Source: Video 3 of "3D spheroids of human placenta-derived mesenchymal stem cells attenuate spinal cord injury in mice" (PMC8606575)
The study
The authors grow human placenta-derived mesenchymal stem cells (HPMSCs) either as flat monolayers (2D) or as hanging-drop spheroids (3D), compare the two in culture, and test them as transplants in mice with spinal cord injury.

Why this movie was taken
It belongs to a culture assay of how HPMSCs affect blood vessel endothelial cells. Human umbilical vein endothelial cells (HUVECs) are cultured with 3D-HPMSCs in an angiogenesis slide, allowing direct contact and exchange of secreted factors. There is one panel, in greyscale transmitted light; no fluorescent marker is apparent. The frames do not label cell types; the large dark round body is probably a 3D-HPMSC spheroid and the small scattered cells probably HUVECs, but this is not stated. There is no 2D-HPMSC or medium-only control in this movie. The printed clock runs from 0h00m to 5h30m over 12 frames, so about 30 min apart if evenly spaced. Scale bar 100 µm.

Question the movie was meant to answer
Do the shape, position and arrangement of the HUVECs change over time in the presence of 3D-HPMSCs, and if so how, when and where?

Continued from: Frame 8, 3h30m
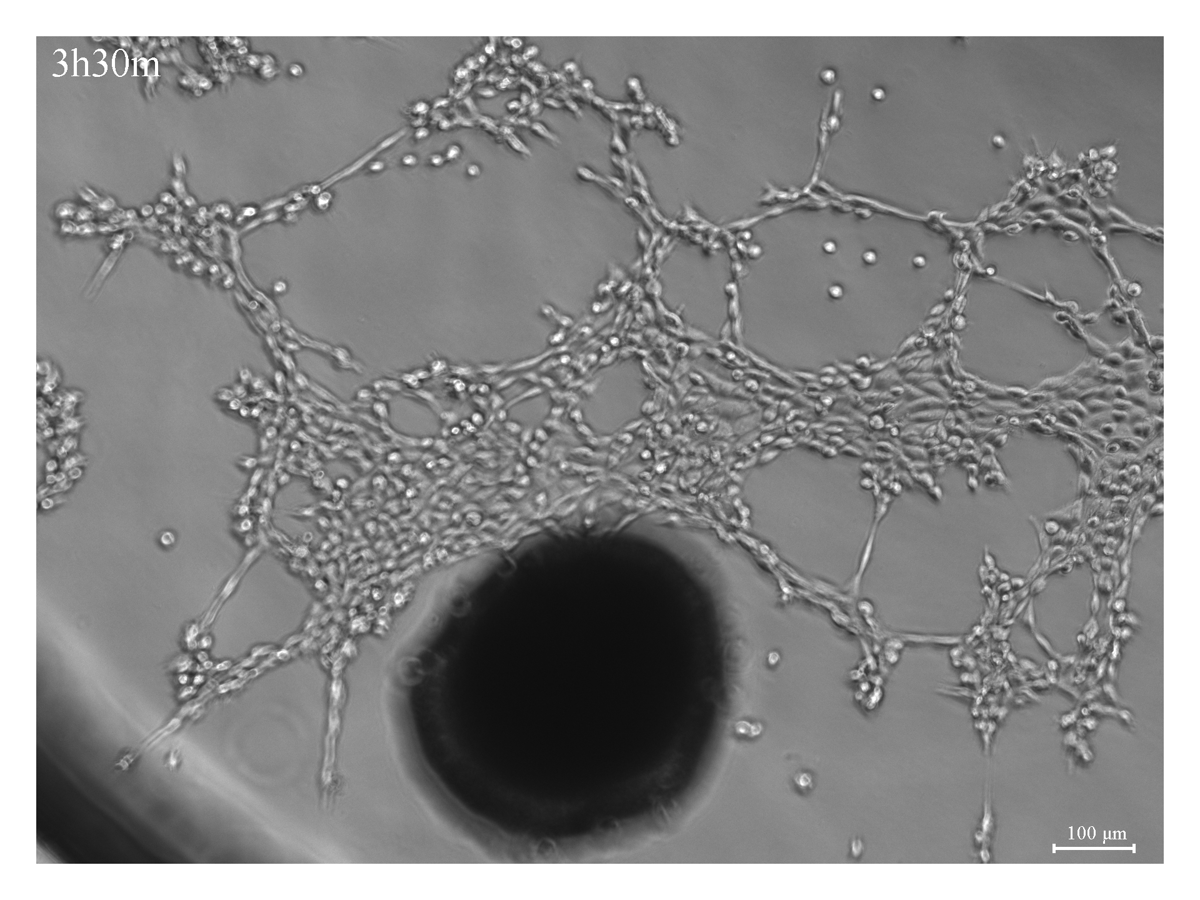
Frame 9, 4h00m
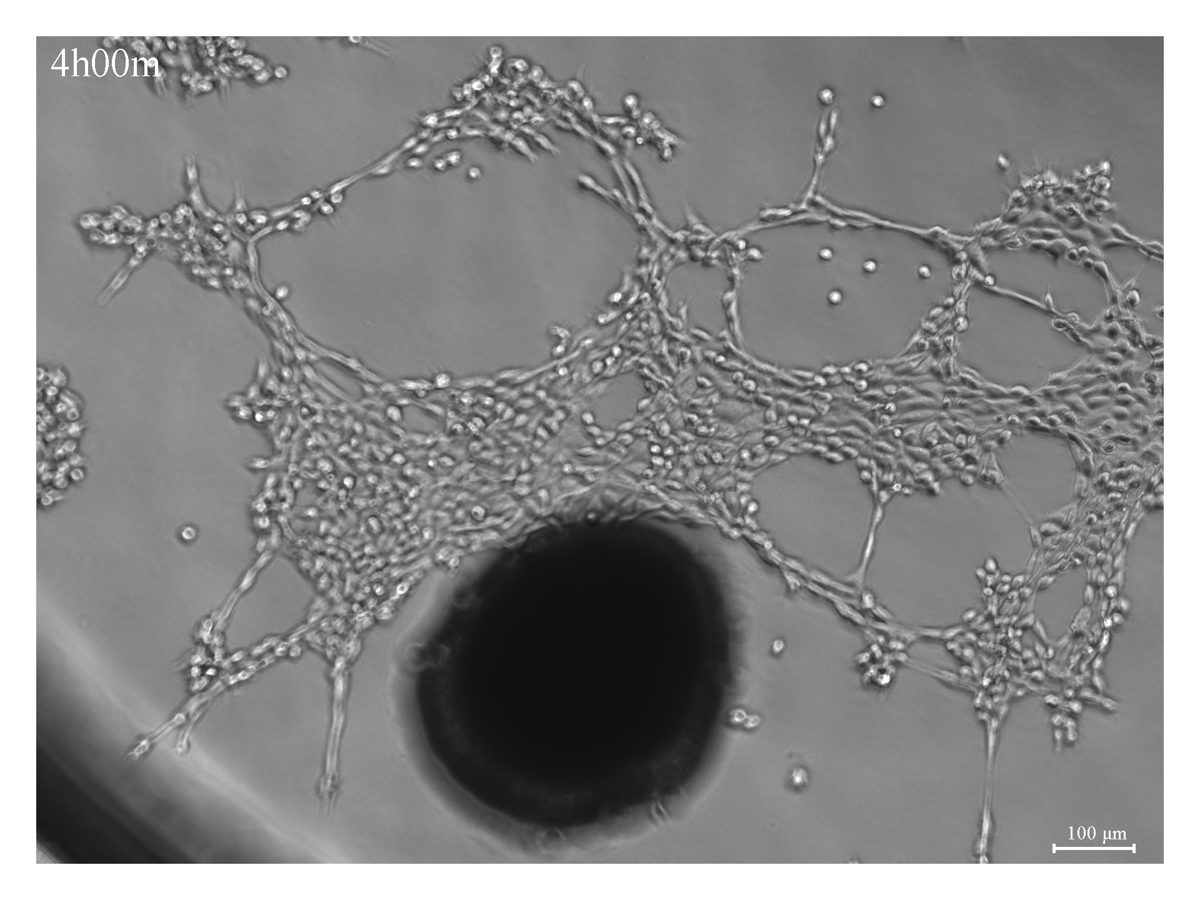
The HUVECs are consolidating, with small meshes collapsing into a broad multicellular sheet while a few bridges still form. Of the openings above and left of the spheroid, one has filled in and another is almost a slit, as their borders draw together. The branch that ended freely inside the large mesh has joined the sheet below, smoothing its border. To the spheroid's right, a clump's side process now makes a second bridge to its neighbour, and a fine process appears to span a gap further up.

The far-left arm has moved inward by roughly 20–30 µm, as has the round cell beneath it. The spheroid has moved about 17 µm toward the network. Round cells on its right shift similarly, but less with distance from the network, strengthening the case for gel deformation. HUVECs now abut more of its upper-left margin, and those at the top are spindle-shaped and lie partly along it, suggesting adhesion or compaction against it. It shows no clear outgrowth.

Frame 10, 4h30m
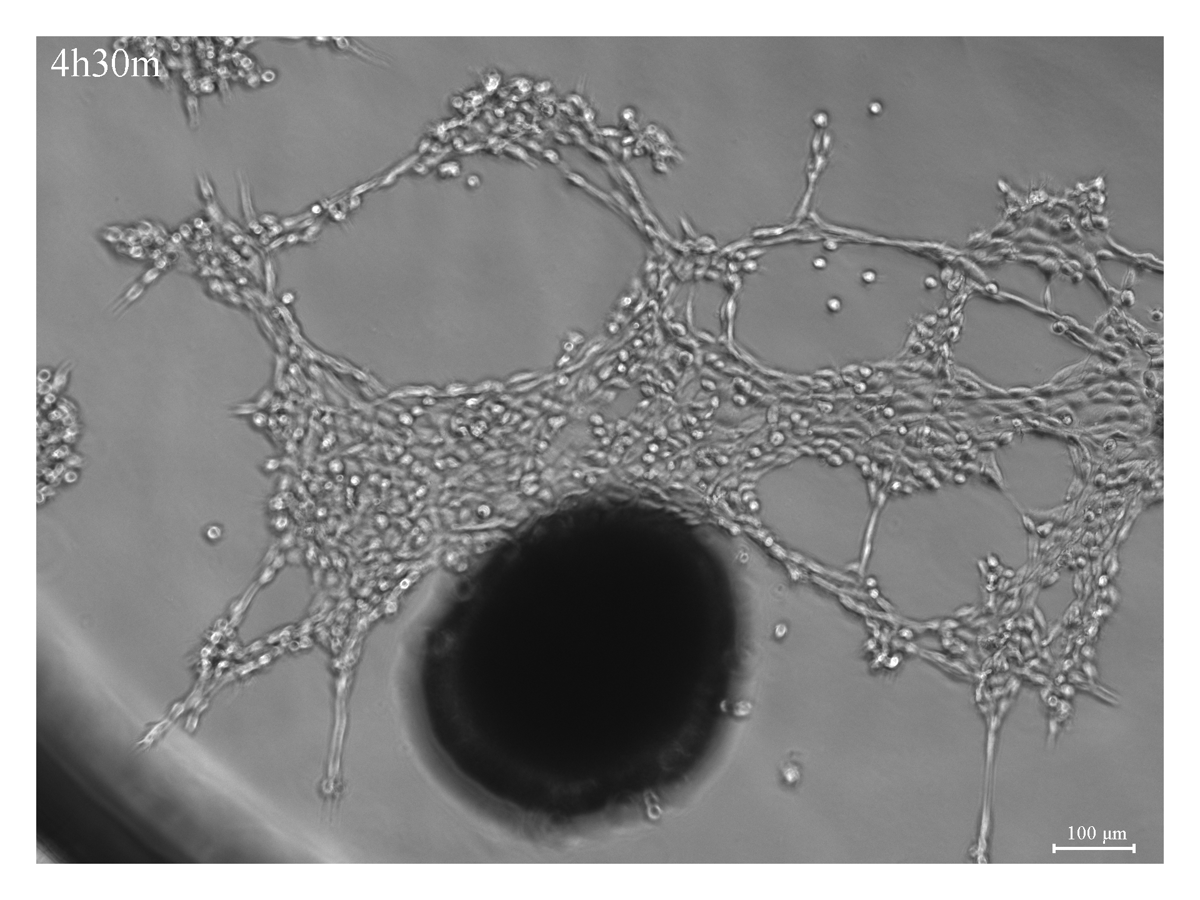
The HUVECs keep compacting their network, and new links now mostly thicken or subdivide it. Inside the sheet above the spheroid the slit has closed and the neighbouring opening is almost filled; small meshes further right are also shrinking. The chain tip left free inside the largest mesh has reached the top cluster, making a second cord along that border, and a short process crosses a mesh at far right. Detached clusters at far left and top left now show longer, tapered protrusions, so protrusion needs neither the spheroid nor the main network.

The far-left arm and its round cell have moved another 25–35 µm inward. The spheroid has advanced roughly 15–20 µm, while small round cells at its lower edge moved less, so it is partly sliding relative to nearby gel. That makes direct pulling by attached cells more plausible, although uneven gel deformation remains possible. Spindle-shaped cells now align more densely across its upper margin, but whether any are HPMSCs cannot be told.

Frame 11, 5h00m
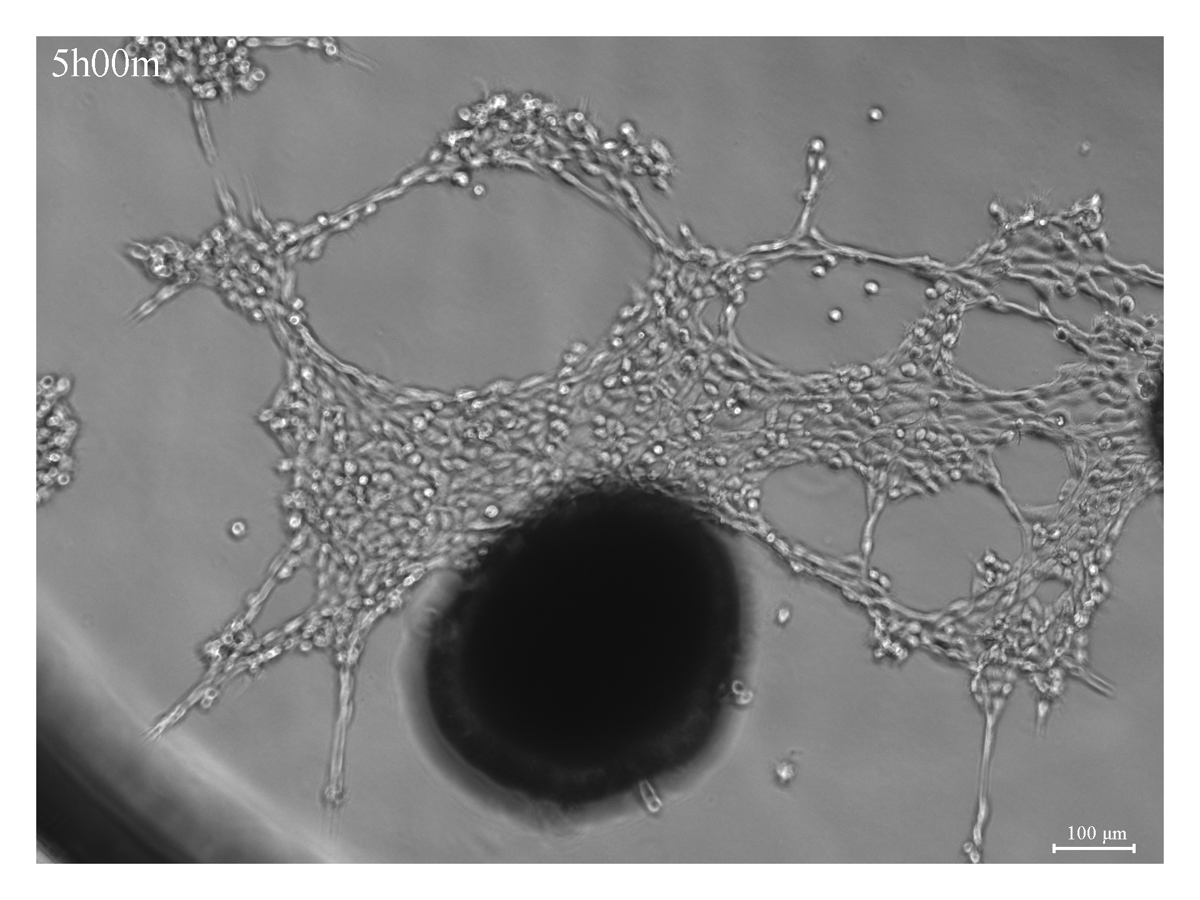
The HUVEC network is contracting on itself and has also gained a link. The top-left cluster has drawn its protrusions into a spindle-celled cord that nearly or fully bridges to the left arm, as expected if protrusions lead and cell bodies follow. Border tension is now shrinking even the largest mesh: its left arm has moved about 30 µm inward and the top cluster about 20 µm down. The lone round cell outside moved about 30 µm without spreading, so the gel is probably still being dragged.

The spheroid has moved roughly 15 µm deeper into the sheet, and a nearby round cell matched it while a more distant one barely advanced. That favours graded gel deformation, although direct pulling remains possible.

At the right edge, an opaque body, probably a second spheroid, is being drawn into view where cords converge. Earlier notes treated right-hand meshes as far from HPMSCs; that comparison is now unsafe.

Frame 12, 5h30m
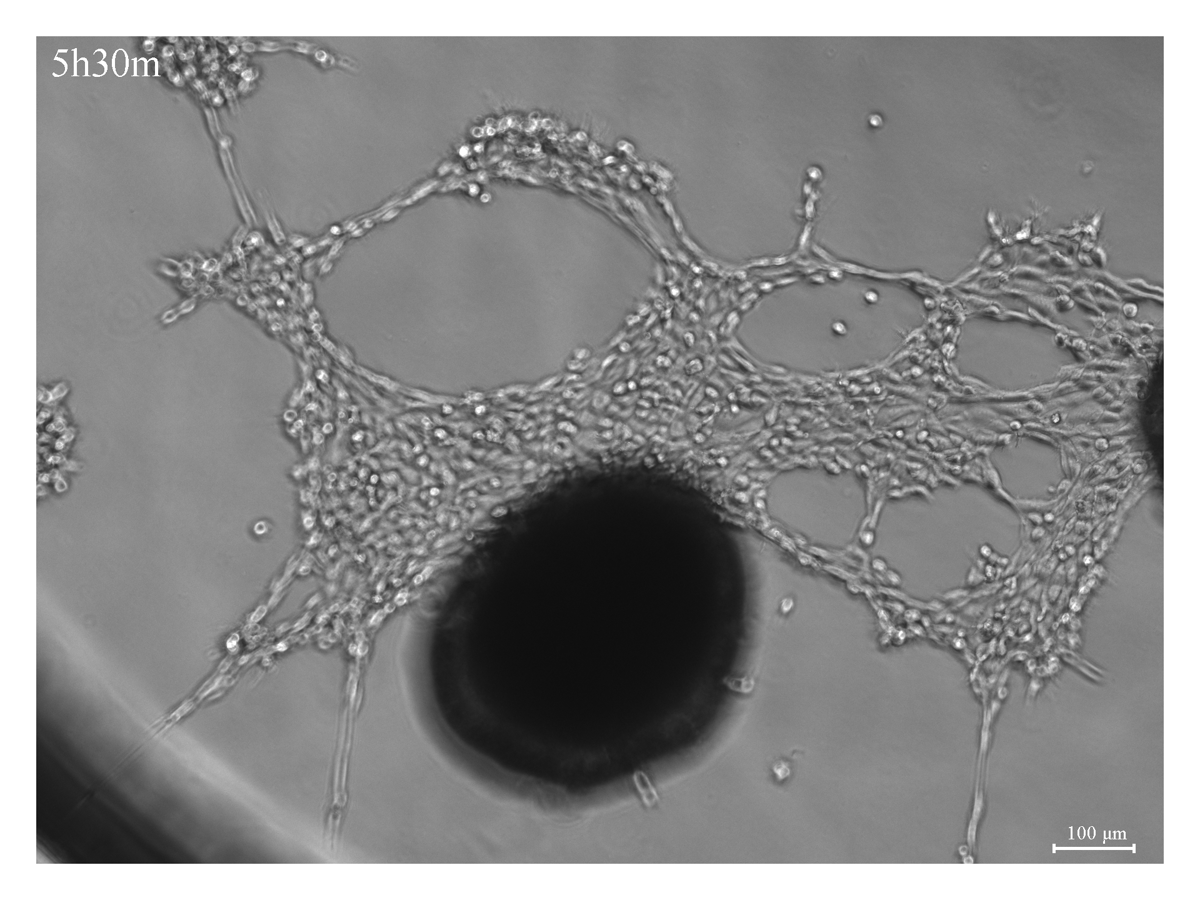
The HUVECs end the movie contracting as one largely connected body, with cords to outside anchors under stretch. The top-left cluster's bridge is now an unbroken, taut cord to the left arm, which has moved about 30 µm inward. A new cord joins the top cluster's outer corner to the branch node below. The strand left of the spheroid has lengthened mainly at its far end, where a rounded tip has drawn out into thin processes, so it is probably still extending outward as well as being held. Borders of the largest mesh keep converging, and a tiny opening at lower right has closed.

The spheroid has moved roughly 20 µm further into the sheet, two to three times as far as cells along its lower margin; one of these is drawn out to about 40 µm between spheroid and gel. This shifts the balance back toward direct pulling by attached HUVECs, although rolling or uneven gel movement could contribute. The second probable spheroid is also drawing inward.

Over 5.5 hours, rounded clumps became cords, then meshes, then a sheet packed against the spheroid. Its size stayed similar, with no clear outgrowth. The movie shows close association, but without a control not that HPMSCs caused the assembly.

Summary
HUVECs adhere, extend protrusions, and pull on neighbours and matrix. Contact under tension would turn clumps into cords, and continued contraction compacts them; in other work endothelial networks on basement-membrane gel visibly drag the gel, and on synthetic fibres blocking myosin stops assembly [PMC6327038]. At 0h00m most cells were rounded singles, clumps or short chains. By 0h30m to 1h30m, cells within chains had become spindle-shaped, with some broken contacts bridged and gaps spanned by thin processes. From 2h00m to 3h30m bridges closed meshes across the field, with a burst at 2h30m, while small meshes began shrinking. The area enclosed by cords rose from about 0.07 to 0.23 mm² at 3h30m, then fell to about 0.12 mm² as contraction took over. From 4h00m to 5h30m the cords above the probable 3D-HPMSC spheroid consolidated into a broad multicellular sheet, leaving large meshes bordered by aligned cells and taut cords to the outside. Separate cell groups fell from about 100 to 10.

The spheroid kept a similar size, showed no clear outgrowth, and moved roughly 165 µm overall, first sideways, then toward the network, ending against the sheet. The well's outer edge stayed almost still, so this is not stage drift. Many unspread round cells also shifted inward, from opposite sides, so contraction probably deformed the gel, with direct pulling a possible addition. This timescale favours rearrangement over division.

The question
Yes, the HUVECs change shape and arrangement in the presence of 3D-HPMSCs. They elongate mainly where they touch others (0h30m to 1h30m), enclose meshes across the field (2h00m to 3h30m), then compact into a sheet (4h00m to 5h30m). They end packed against the spheroid's upper margin, but the spheroid itself moved toward them, so this does not show HUVEC attraction. The movie answers the descriptive question clearly; 0h00m, 1h30m, 3h30m, 4h00m and 5h30m show it best. It does not show that HPMSCs caused the change: medium from placental mesenchymal stem cells does promote HUVEC tube formation elsewhere [PMC7890636], but there is no control here, and a probable second spheroid at the right edge (5h00m to 5h30m) undermines near-versus-far comparison.

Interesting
The spheroid was displaced into the network, mostly after 2h00m, often moving further than nearby round cells. A cell on its trailing margin was drawn out between spheroid and gel late on, as if the spheroid was sliding. HUVECs may haul it through adhesions as well as through the gel. The displacement is certain, the mechanism only moderately so. Beads in the gel, an inert sphere of matching size, and blebbistatin would separate these.

Isolated cells mostly stayed round for hours while connected ones elongated. Contact or tension may license spreading, but these cells could be dying or poorly attached; confidence is low. Viability dyes, VE-cadherin blockade, and placing single cells on pre-stretched gel would test this.

Cells along concave mesh borders became smooth and aligned, whereas convex outer edges of clusters kept rounded cells and hair-like protrusions (top cluster, 4h00m to 5h30m). Edge tension may suppress protrusion along loaded borders. I am fairly sure of the pattern but guessing at the cause. Live F-actin and phospho-myosin imaging, with laser cutting of a border, would test whether protrusions return.

